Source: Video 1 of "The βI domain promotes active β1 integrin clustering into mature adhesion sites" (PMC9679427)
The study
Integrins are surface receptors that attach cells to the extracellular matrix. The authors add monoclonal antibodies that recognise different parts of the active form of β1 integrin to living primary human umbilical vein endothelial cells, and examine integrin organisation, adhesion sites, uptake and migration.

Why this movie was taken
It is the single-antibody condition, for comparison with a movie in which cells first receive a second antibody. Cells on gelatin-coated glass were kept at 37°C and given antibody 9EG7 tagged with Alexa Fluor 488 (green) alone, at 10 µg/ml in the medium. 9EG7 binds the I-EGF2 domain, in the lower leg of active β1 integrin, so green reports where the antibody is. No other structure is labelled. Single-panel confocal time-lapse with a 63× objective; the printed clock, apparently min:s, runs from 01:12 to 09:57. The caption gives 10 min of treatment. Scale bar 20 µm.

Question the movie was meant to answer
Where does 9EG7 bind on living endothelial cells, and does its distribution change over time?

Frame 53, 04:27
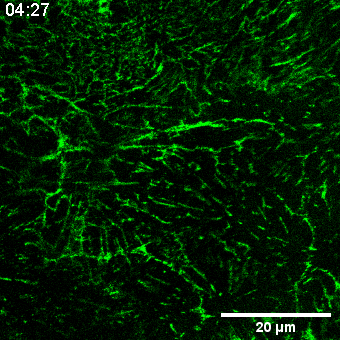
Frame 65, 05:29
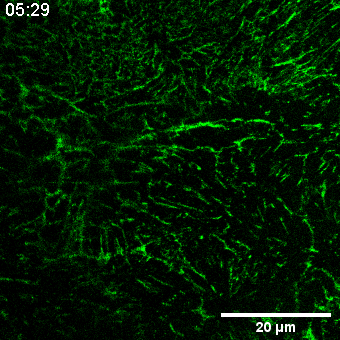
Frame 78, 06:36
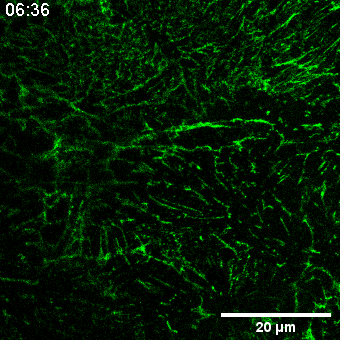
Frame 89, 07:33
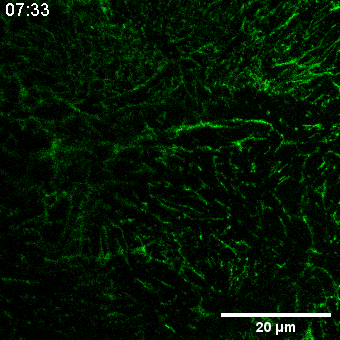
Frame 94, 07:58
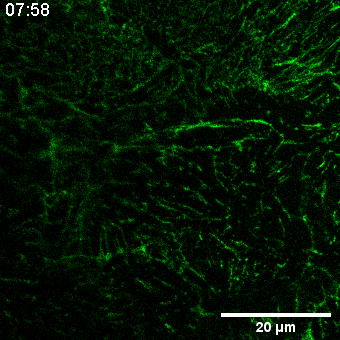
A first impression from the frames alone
The branched adhesion node collapses into an upright streak while moving toward an unlabelled space, and the zone it leaves fills with diffuse signal. Seen: the star-like figure of 01:22 to 04:27 shifts about 1.5 µm away from the arc, loses its clear far arm and becomes an upright streak. At 04:27 a curved line partly encloses a dark rounded area on that side; it is much less distinct in the sharp frames near 08:04. Behind the figure, haze and faint strands occupy ground that was mostly dark at 03:05. Inference: a cell margin may be advancing into a small gap, or a tri-cellular contact may be remodelling, with new ventral membrane and fine adhesions behind it. Loss of one anchor followed by recoil is an alternative, although the slow steady movement fits active pulling better than elastic recoil.

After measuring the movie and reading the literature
A branched integrin node slides 1.6 micrometres sideways
In one living endothelial cell layer, one bright branched patch of active integrin slid steadily sideways by about 1.6 micrometres in four minutes and one of its arms faded; why it moved was not tested, and nothing shows that a hole between cells was closing.

What cannot be tested comes first. This movie labels only antibody 9EG7. There is no membrane, junction, actin or matrix label and no antibody-free control, so the cause of the event is untested. The count is one node in one movie.

That node did move. Between frames 53-57 and 99-103 it shifted 1.55 µm away from the arc, at 0.39 µm/min on average, and its stem moved equally far a little later. A reference line stayed put over the same frames, although it was unreliable earlier when labelling was weak. Brightness steps, probably focus changes, are strong on this side of the field, yet the node does not jump at them. The shift fades within a few µm behind the node, and two other patches of the field move as far. The left arm halves in relative brightness, so the change from star to streak is also real.

The dark space is a weaker story. Its node-side edge moves and its width narrows from about 7.3 to 6.0 µm, but the far line is fixed and gains contrast through frames 97-105, fading only after frame 108. The area change lies within scatter at one measure and depends on threshold at another. Early soluble antibody is as bright there as next to it, so nothing marks a hole, although a hole is not excluded.

Signal behind the node rises 1.34-fold against 1.08-fold for the field, and strands appear. Against a biological reading, left-side blocks reach that rise elsewhere, the vacated strip does not fill, and most of the rise arrives at the step at frame 95. Against a pure focus reading, the ratio ignores the step at frame 100.

The simplest account is that a cell pulled a branched adhesion or matrix network sideways, probably near a cell border. A junctional lamellipodium is a fair rival by size and duration. Release of the fading arm is unlikely, since the node moves toward it. The full sequence was seen in 0 of 4 other movies; in V5, the one with the same antibody alone, one streak chosen for its motion moved a similar distance.

Fig 1D shows this field with the change visible, while the legend calls labelling stable over time. That statement concerns localisation to fibrillar adhesions and is not overturned. Local displacement of matrix by cells is known. What remains is one measured, ordinary case.

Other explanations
1. Cell margin advancing into a gap, or a junction-based lamellipodium: about 22%. For: strands behind; a few µm in about 5 min matches JAIL. Against: far edge fixed until frame 112, area change within scatter, strip just behind does not fill. The soluble-antibody level in the dark area (3.70) equals its neighbours (3.74-3.88); nothing marks it as cell-free, but the test cannot separate gap from thin cytoplasm, because the early plane seems higher. Deciding test (membrane label) cannot be run.
2. Release of an anchor with slow relaxation: about 12%. For: an arm fades during the motion. Against: the node moves toward the fading left arm; the right arm persists (4.1 to 3.2).
3. Focus or tilt artefact for the motion: about 3%, disfavoured by position continuity at steps. For the extra signal behind, a focus contribution is about 40% likely: most of the rise comes at the step at frame 95, though the ratio ignores the step at frame 100.
4. Pulling or clustering caused by bivalent 9EG7: about 8%; cannot be tested, as no unlabelled movie exists.

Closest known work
Nearest opened: PMC6759523 (passages): live collagen imaging; cells locally move, stretch and distort fibrils, with a summary of earlier fibronectin work. Same: local cell-driven displacement of matrix networks. Differs: bone cells, collagen, longer time-scale.
PMC7815704 (passages): junction-associated intermittent lamellipodia in HUVEC, 1-5 µm in about 5 min, closing gaps. Same: cell type, size, duration. Differs: VE-cadherin and actin; no gap shown here.
PMC9679427 (source, opened): same field; reports stability, not displacement.
Left as new: only one measured case, in active-β1 labelling on endothelial cells, with speed and shape change.
Abstract only: PMC6119192, PMC7328166. Classic papers on fibrillar adhesion translocation and on ventral lamellipodia in micro-wounds are remembered but were not retrieved, so they are leads and may already cover this.

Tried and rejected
Drift, repeated frames, saturation and focus as causes of the motion. Closed-area segmentation of the dark region leaked at some thresholds; windowed areas and widths disagree on area loss. Control rung near x = 100 hopped; discarded. Soluble antibody as negative stain for a gap: inconclusive. Shift of the bright spot at the arc's left end is partly a new spot growing from about frame 65, so not used. Not run, for want of calls: a full count of moving and still nodes in V5, and the same tracking in V3 and V4.

